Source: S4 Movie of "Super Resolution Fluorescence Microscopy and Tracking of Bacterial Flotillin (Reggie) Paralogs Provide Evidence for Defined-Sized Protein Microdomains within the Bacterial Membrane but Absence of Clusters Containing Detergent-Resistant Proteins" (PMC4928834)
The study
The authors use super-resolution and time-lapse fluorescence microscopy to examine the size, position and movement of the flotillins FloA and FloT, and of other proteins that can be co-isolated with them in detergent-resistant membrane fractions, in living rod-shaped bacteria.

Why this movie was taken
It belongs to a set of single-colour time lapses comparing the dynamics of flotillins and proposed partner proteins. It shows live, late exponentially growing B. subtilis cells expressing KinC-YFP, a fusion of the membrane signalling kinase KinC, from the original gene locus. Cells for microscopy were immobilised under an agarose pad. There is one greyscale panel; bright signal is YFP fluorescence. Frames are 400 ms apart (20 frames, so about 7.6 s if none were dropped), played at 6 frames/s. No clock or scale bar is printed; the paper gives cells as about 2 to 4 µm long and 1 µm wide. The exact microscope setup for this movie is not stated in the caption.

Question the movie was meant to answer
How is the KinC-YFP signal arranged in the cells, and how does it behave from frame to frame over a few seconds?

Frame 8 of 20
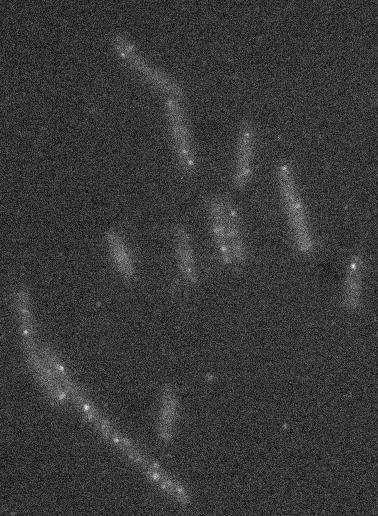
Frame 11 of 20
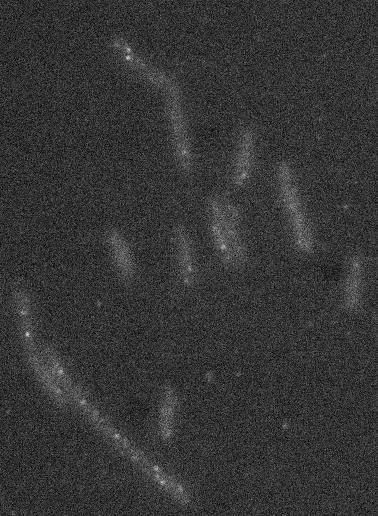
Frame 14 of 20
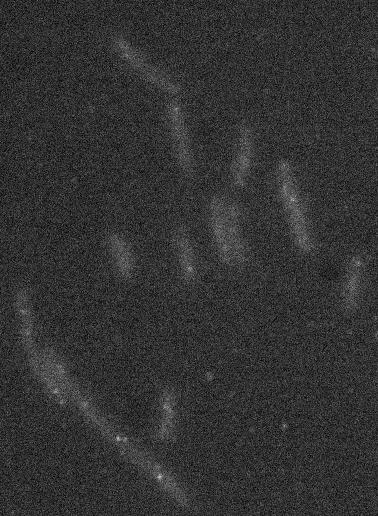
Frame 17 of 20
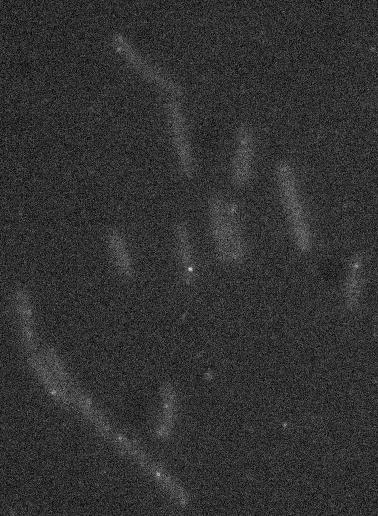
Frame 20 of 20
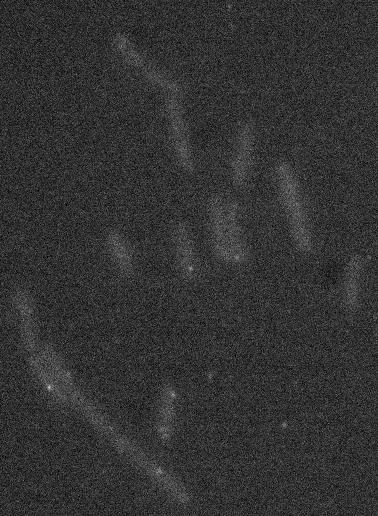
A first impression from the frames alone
A KinC site that never moves regains brightness late, while the rest of the field is bleaching. Frames: a spot sits at almost the same place in essentially every frame. It is bright early, weak around frames 8-13, clearly brighter in frames 15-17, then dimmer again by frame 20. The cell's diffuse signal does not rise with it. Established: bleaching can only remove signal. Inference: either unbleached KinC arrives at a fixed acceptor site, or a fixed assembly changes focal height, or YFP leaves a dark state. Fresh KinC captured at a pre-existing site would mean the site outlives its occupants, which a simple diffusing cluster would not predict.

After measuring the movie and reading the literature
One lingering KinC spot brightens again late
In a field where the fluorescent kinase KinC is bleaching and most spots wander off or vanish, one spot of 59 stays within a few pixels for about eight seconds and roughly doubles in brightness late on; newly arrived protein and a flickering tag explain this about equally well, and the movie cannot choose.

The tests that would settle the cause, fixed cells and local bleaching, cannot be run on this movie, so the cause is untested. What follows rests on one event in one cell.

KinC is a membrane kinase whose tagged spots here mostly wander or vanish within seconds. One spot in a small rod does not. It is the only one of 59 bright early in-cell foci found near its place in at least 19 of 20 frames; the average is under six. Its fitted brightness falls from about 150 to 47-69 by frames 12-14, then reaches 123-148 in frames 15-17 and drops again. At 300 random places in cells the same measurement never gave so large a rise, and the dim phase is itself a real spot. The rest of the cell is flat and a speck outside the cells has no late rise.

Two parts of the first reader's account need narrowing. 'Never moves' is too strong: after drift correction the centre ranges over about 2.7 px between phases, and the late light sits about 0.9 px from the dim-phase light. The spot also sharpens slightly as it brightens, which was named as a sign of focus change. The sharpening is too small to supply the extra light by itself, since the integrated signal still rises about 1.7-fold (arithmetic on).

The gain is comparable to other late dim spots, so one or two fluorophores may suffice, though the unit was not calibrated. I narrowly prefer unbleached KinC arriving and being held (about 40%). YFP leaving a dark state is nearly as likely (about 35%); such states are documented for eYFP. No arriving spot is seen at frame 14, and the rise is spread over frames 13-15, both of which count against a clear arrival. A passing spot that stopped by chance remains possible.

Regain of light is ordinary in this study. The same rule finds it at 18 of 355 FloA, 9 of 53 FloT and 1 of 21 NfeD2 sites, and 2 of 47 KinC sites. The paper reports regain in half of the analysed FloT spots and reads it as recruitment, marking such a step in Fig 3D. For KinC it reports fast movement and still images. What is left as new is a single KinC example. It does not show that a KinC site outlives its occupants.

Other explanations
1) YFP leaving a dark state in an assembly already there, about 35%. For: change on the scale of one or two dim spots; eYFP enters reversible or irreversible dark states (PMC4571581); no arriving spot at frame 14. Against: the 0.9 px offset, weakly. 2) A mobile focus stopping by chance over a lit site, about 15%. About 0.04 appearances per 3 px disc (my arithmetic), so over 59 foci coincidences are expected somewhere, and this site was picked after the fact; but few stay six frames. 3) Focal or local height change, about 7%. The first reader's refutation test comes out partly for it: in averaged aligned frames width falls from 1.72 +/- 0.06 to 1.56 +/- 0.03 px as the spot brightens. But amplitude times width squared still rises about 1.7-fold (my arithmetic), so sharpening alone does not supply the light; motion and background can also widen the dim average. 4) Noise, lamp, camera or splice, under 3%: null 0 of 300 and flat controls.

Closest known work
Nearest, opened: PMC4928834 itself. Same: YFP focus regains light during bleaching, read as recruitment. Different: FloT, slow assemblies, 20 ms frames. Left as new: one example in KinC, otherwise described as fast. Other papers opened as passages only: PMC7064775 (DgcK-mVenus in B. subtilis, static and mobile fractions; no refilling of a site in the passages); PMC6120080 (B. subtilis membrane proteins including YycG, static and mobile fractions; not KinC); PMC4571581 (eYFP blinking and dark states in vitro, the photophysical rival); PMC4409396 (flotillin foci reorganise; no KinC refilling found); PMC8749435 (KinC regulation; no KinC localisation found). Not opened: PMC4780735 (abstract start: clustering of the kinase BaeS in E. coli).

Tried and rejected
Loose rise search (41 events in KinC, 328 in FloA) counted moving spots, so replaced by the occupancy rule. Mass balance between site and cell: too noisy. S8 as KinC repeat: thresholded. S1 as step-level control: fixed boxes, fluctuating frame mean, used only qualitatively. My earlier wording that no spot lies nearby was too strong: a weak one lies 12 px away at frames 11 and 13. My earlier 'width differs little, within error' is withdrawn: averaged frames show a small sharpening.

